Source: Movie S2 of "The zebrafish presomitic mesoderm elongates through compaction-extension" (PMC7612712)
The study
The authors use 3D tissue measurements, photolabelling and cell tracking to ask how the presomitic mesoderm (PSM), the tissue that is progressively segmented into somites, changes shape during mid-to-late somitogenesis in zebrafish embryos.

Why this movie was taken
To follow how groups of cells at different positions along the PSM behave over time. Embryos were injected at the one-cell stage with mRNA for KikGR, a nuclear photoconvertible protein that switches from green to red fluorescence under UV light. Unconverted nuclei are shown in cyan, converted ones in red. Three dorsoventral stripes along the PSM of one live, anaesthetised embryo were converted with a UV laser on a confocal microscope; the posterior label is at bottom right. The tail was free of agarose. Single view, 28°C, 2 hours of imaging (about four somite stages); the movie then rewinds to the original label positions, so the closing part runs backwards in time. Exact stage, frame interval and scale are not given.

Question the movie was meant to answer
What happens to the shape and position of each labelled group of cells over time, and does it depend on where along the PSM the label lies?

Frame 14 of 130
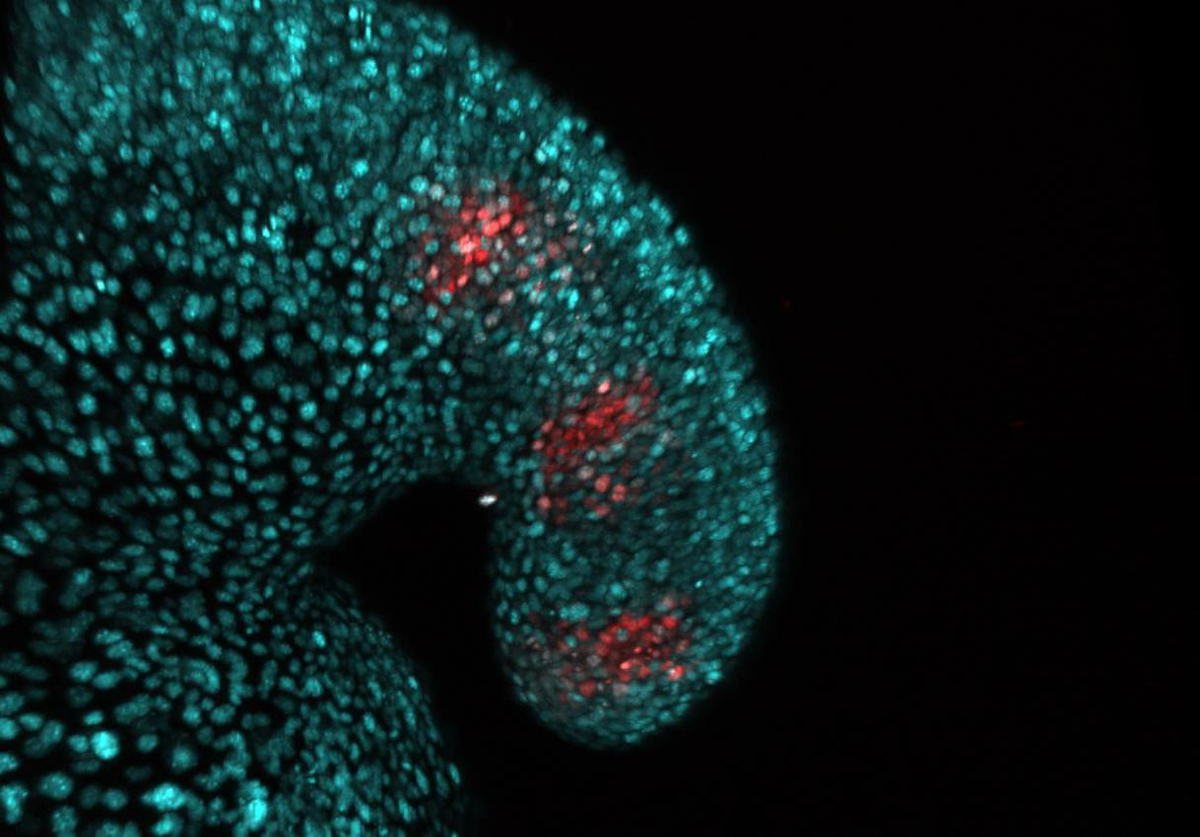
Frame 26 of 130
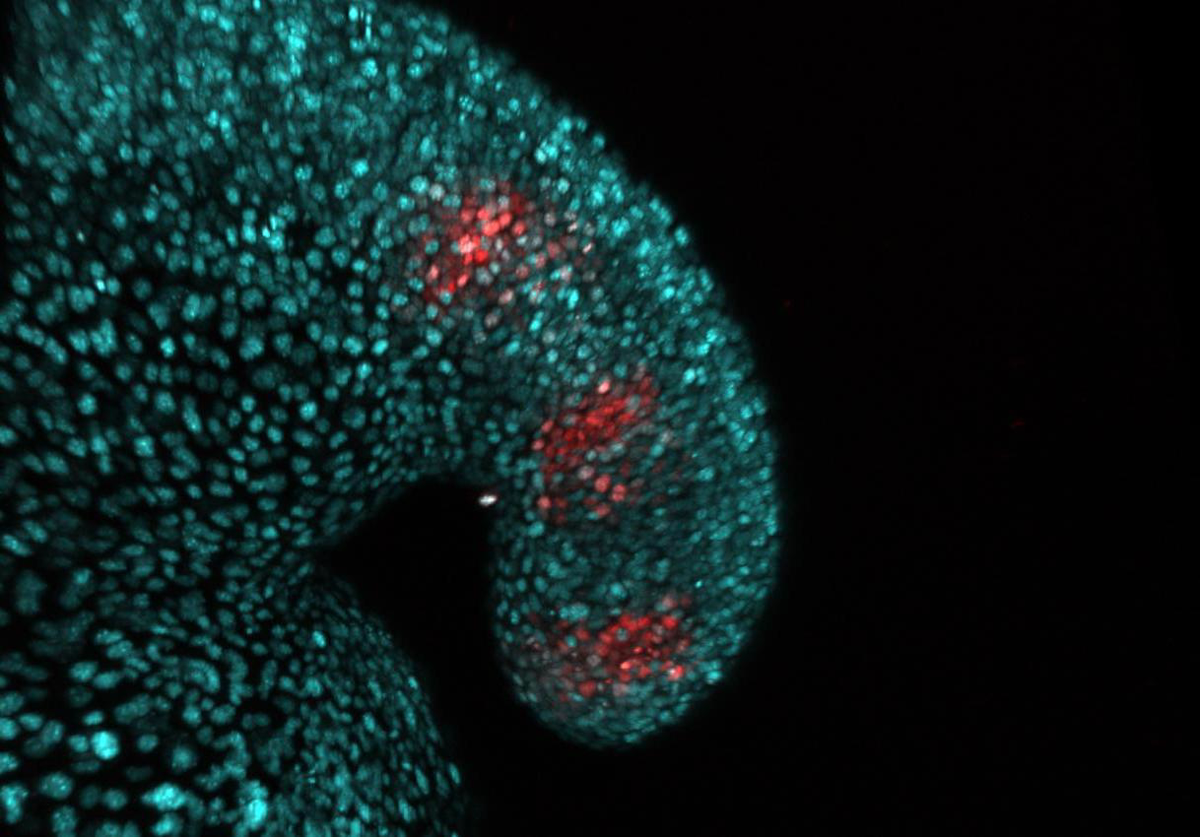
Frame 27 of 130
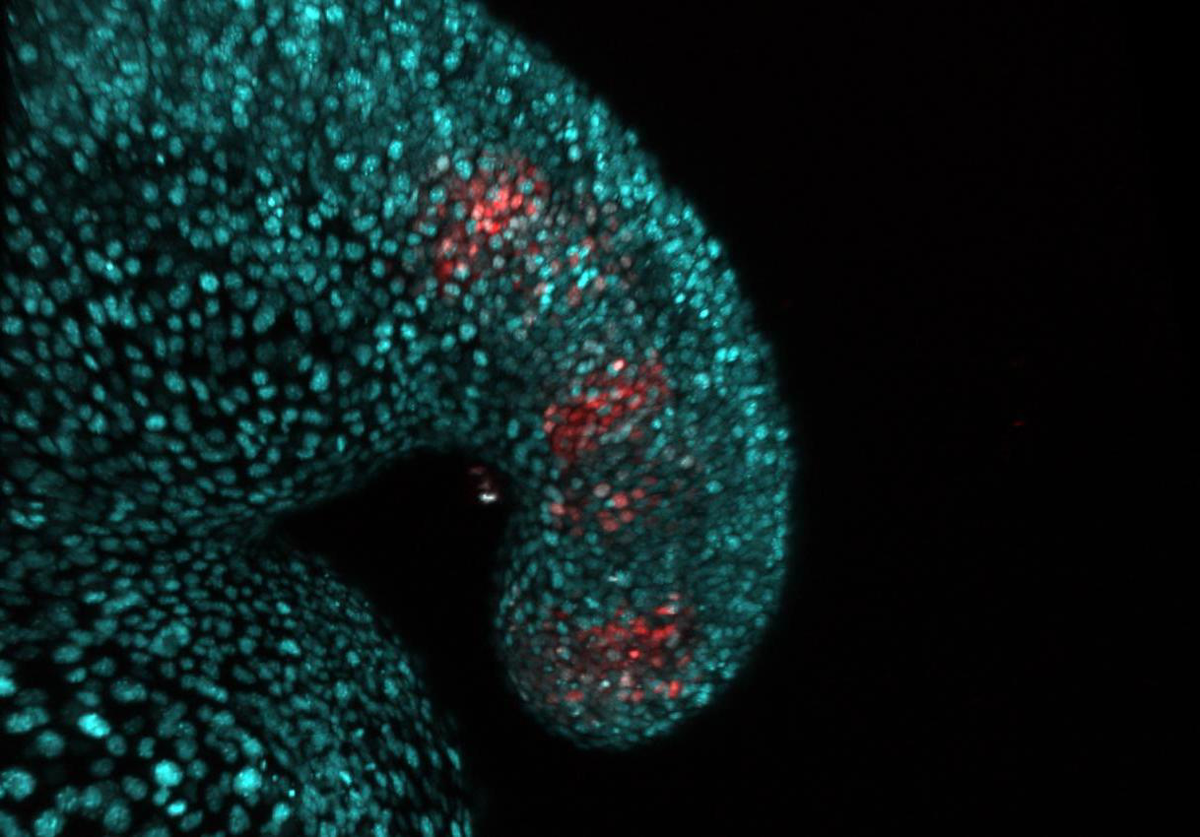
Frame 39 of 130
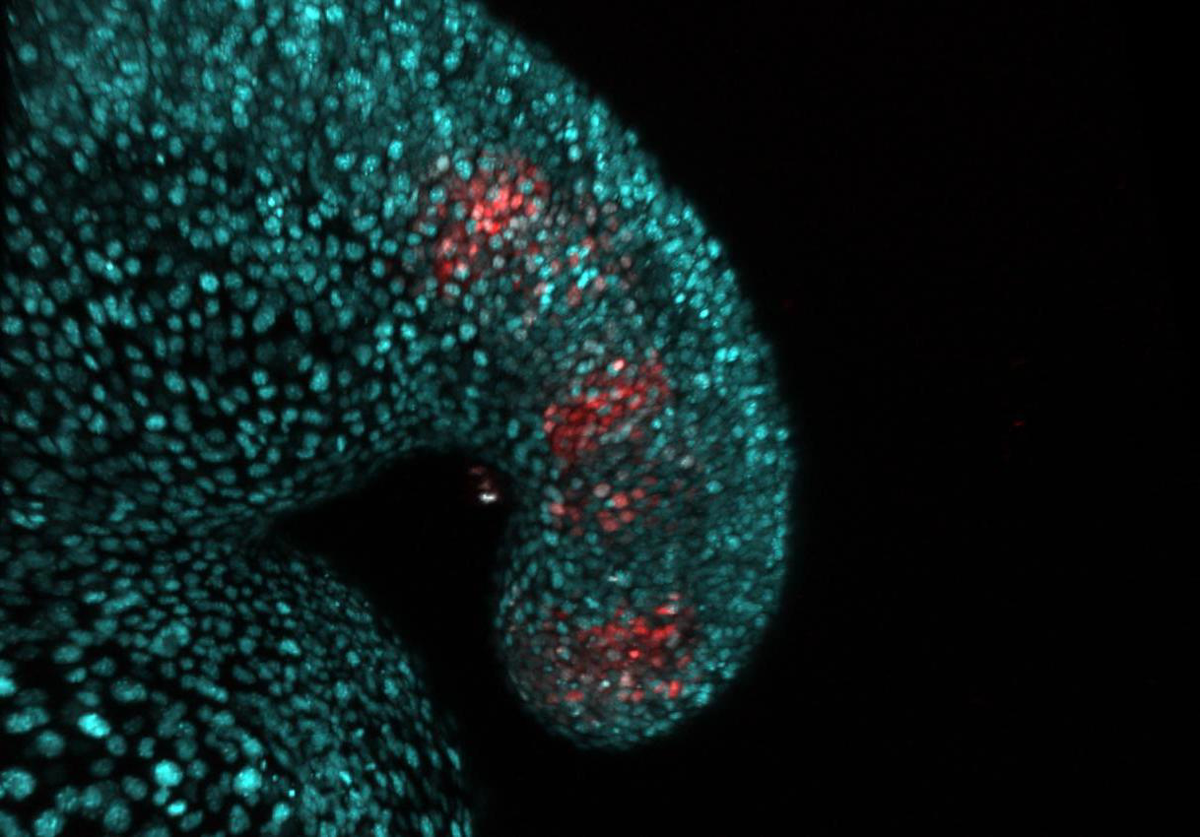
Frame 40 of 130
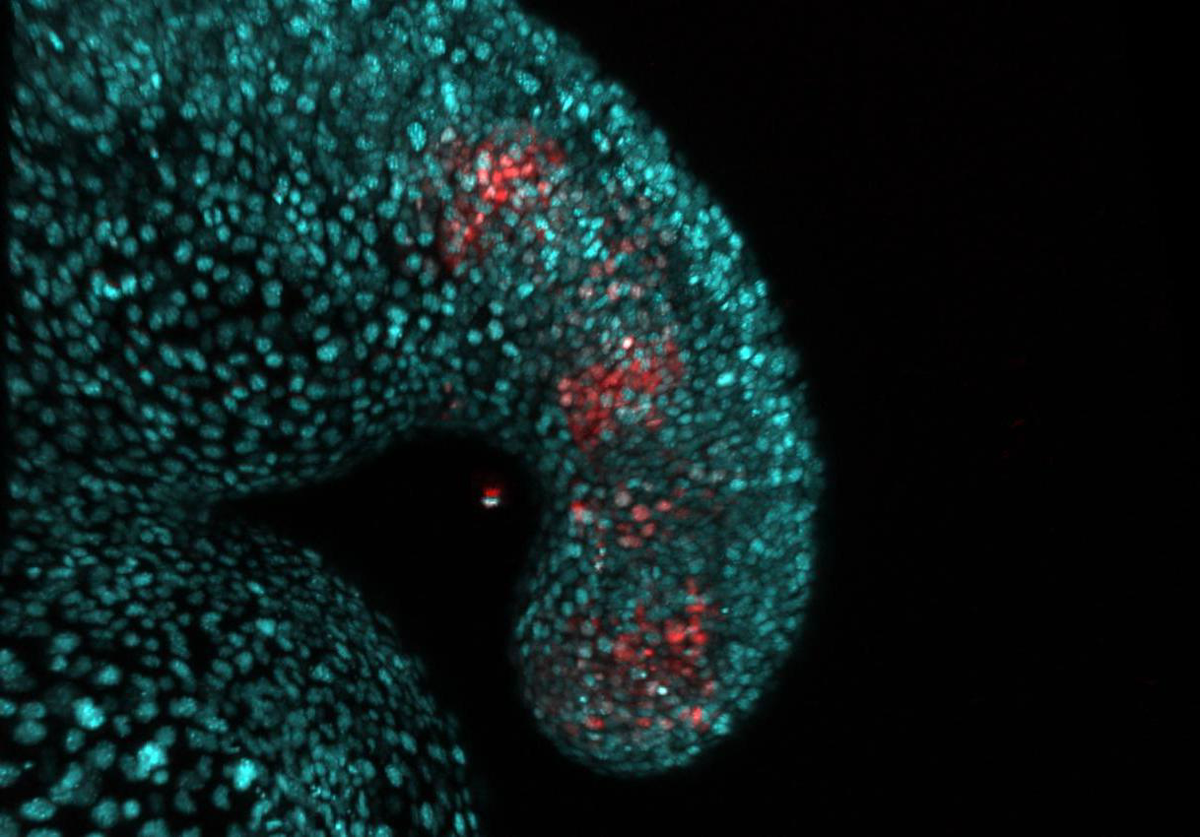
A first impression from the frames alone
A second cell layer, probably skin, slides tipward relative to the PSM at all three labels. At the start, pale converted nuclei lie over or close to each core. At each later time point they lie farther tipward, while the crowded, blurred nuclei of the two anterior cores stay together. The direction is the same at all three labels, and small sets of nuclei keep their arrangement between steps, which random PSM mixing would not readily produce. The nuclei are rounder and sharper than core nuclei, so a superficial layer is the best guess, but depth is not shown. One UV stripe would then report two tissues moving differently, so the label may reveal shear between layers. Only relative motion is visible: skin moving posteriorly or PSM moving anteriorly beneath it would both fit.

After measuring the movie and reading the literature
One tail label splits into two moving groups
In one growing zebrafish tail, one of three colour stripes measurably splits in two: scattered nuclei, possibly skin, stay closer to the tail tip while the segment-forming tissue marked with them moves headward.

What cannot be tested here comes first: the movie is flattened and has no skin marker, so depth and identity of the second population are unproven, and there is one embryo.

What is seen: at 1 of 3 labels, the middle one, a UV stripe meant to mark PSM splits in two. The file has five real images, each held for many frames and then rewound. Pale converted nuclei leave the tipward edge of the middle core while the core stays compact. In 3 of 3 tracked steps their displacements diverge: patch (7,-1), (12,22), (6,26) px; core (-18,12), (-24,12), (-25,12). They end about 92 px farther apart, a third of the tail's width. The tip moved 41 px the same way, so the patch nearly keeps pace with the tip and the PSM moves headward.

Never-converted nuclei support this in part. Near the middle label their best displacement matched the patch in 2 of 3 steps, and ventral-flank nuclei did so in 2 of 3. Between the anterior patch and middle core, one step shows two motions, one matching the core, though the other is 17 px from the vector set beforehand.

Several results go against the reading. Matching nuclei as a rigid set beat its null in 1 of 3 steps. The set vector failed in 2 of 3 anterior steps. The anterior split is visible but not securely tracked, and the posterior label cannot separate slip from stretching. 'All three labels' is too strong, and 'rounder' is barely supported. In Movie S3 all 8 windows followed moved headward in the tip frame; that test is poor, but it does not help.

Skin remains the best guess: patch nuclei are sparser and less converted, and fixed slices in Movie S1 show sparse nuclei over dense PSM. PSM mixing, deep tissue, fin mesenchyme and parallax are less likely, not excluded.

The paper does not report it in what I read. It measures label shape (Fig 2D-F), analyses PSM tracks only, and plots PSM moving anteriorly relative to the tip (Fig S8A), which agrees with the core here.

The kind of motion is known: grafted axolotl epidermis stays at its axial level while PSM shifts anteriorly (PMC10177618). What is left as new is a probable zebrafish case at one label, and a caution, untested, for reading projected photolabels.

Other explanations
1. PSM mixing or convergent extension. Predicts spreading, not a patch leaving a compact core, and not unconverted flank nuclei sharing its vector. Weakened by neither depth nor single-cell tracks, and quite possible at the posterior label, where the paper reports most mixing and stretching. About 0.12 for the middle label.
2. A deep tissue (notochord, gut, opposite flank) converted by the same beam. Also predicts sliding; co-moving ventral-flank nuclei argue against it, depth is unknown. About 0.08.
3. Mesenchyme leaving the PSM for the fin (Fig S2 legend). Predicts dorsal or ventral exit rather than a tipward sheet. About 0.04.
4. Stage drift, uncurling or changing view angle. Rigid drift moves both populations alike; parallax could add apparent slip between depths, but about 92 px with opposite y-signs at one spot is large for it. Not measured. About 0.06.
5. Splicing or compression artefact. Held frames and rewind were identified. Near-zero cyan peaks may be fixed pattern and do not match the patch vector. Negligible for the red result.

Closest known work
Nearest: PMC10177618 (opened, passages). Axolotl grafts: all investigated tissues shift anteriorly during trunk and tail elongation except epidermis, which stays at its axial level; PSM flow is described as directed by stationary epidermis. Same: PSM moves headward under a layer that does not. Differs: axolotl, grafts. Left as new: only the zebrafish case, seen as one photolabel splitting in one embryo.
PMC5773182 (opened, passages): zebrafish presumptive epidermis, 20-26 somites, is motile and moves into the midline fin fold; no axial slip against PSM in the passages read.
PMC7612712 (source, opened): PSM moves anteriorly relative to tip and notochord; skin not treated.
PMC8327291 (title and opening only): notochord mechanically elongates the somitic compartment in zebrafish; not skin.

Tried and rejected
Peak-set matching: above the best mirrored null in 1 of 3 middle-patch steps, 1 of 3 anterior-patch steps (by one nucleus) and 1 of 3 core steps (by one), so 'nuclei keep their arrangement' rests on template matching and on the eye. Single-window cyan matching: too noisy. Averaged cyan: failed for the pre-set vector at mid t1-2 (two of three bands) and anterior t1-2 and t3-4. Nuclear-size filtering: no layer assignment. Posterior template matching: incoherent. Movie S3: 8 of 8 windows went headward in the tip frame; ventral tracks broke (minimum NCC 0.21-0.32), dorsal-edge tracks were steady but an edge constrains them poorly, and PSM speed could not be compared because colour is set by position. Searches for a zebrafish report of skin sliding over PSM found none.

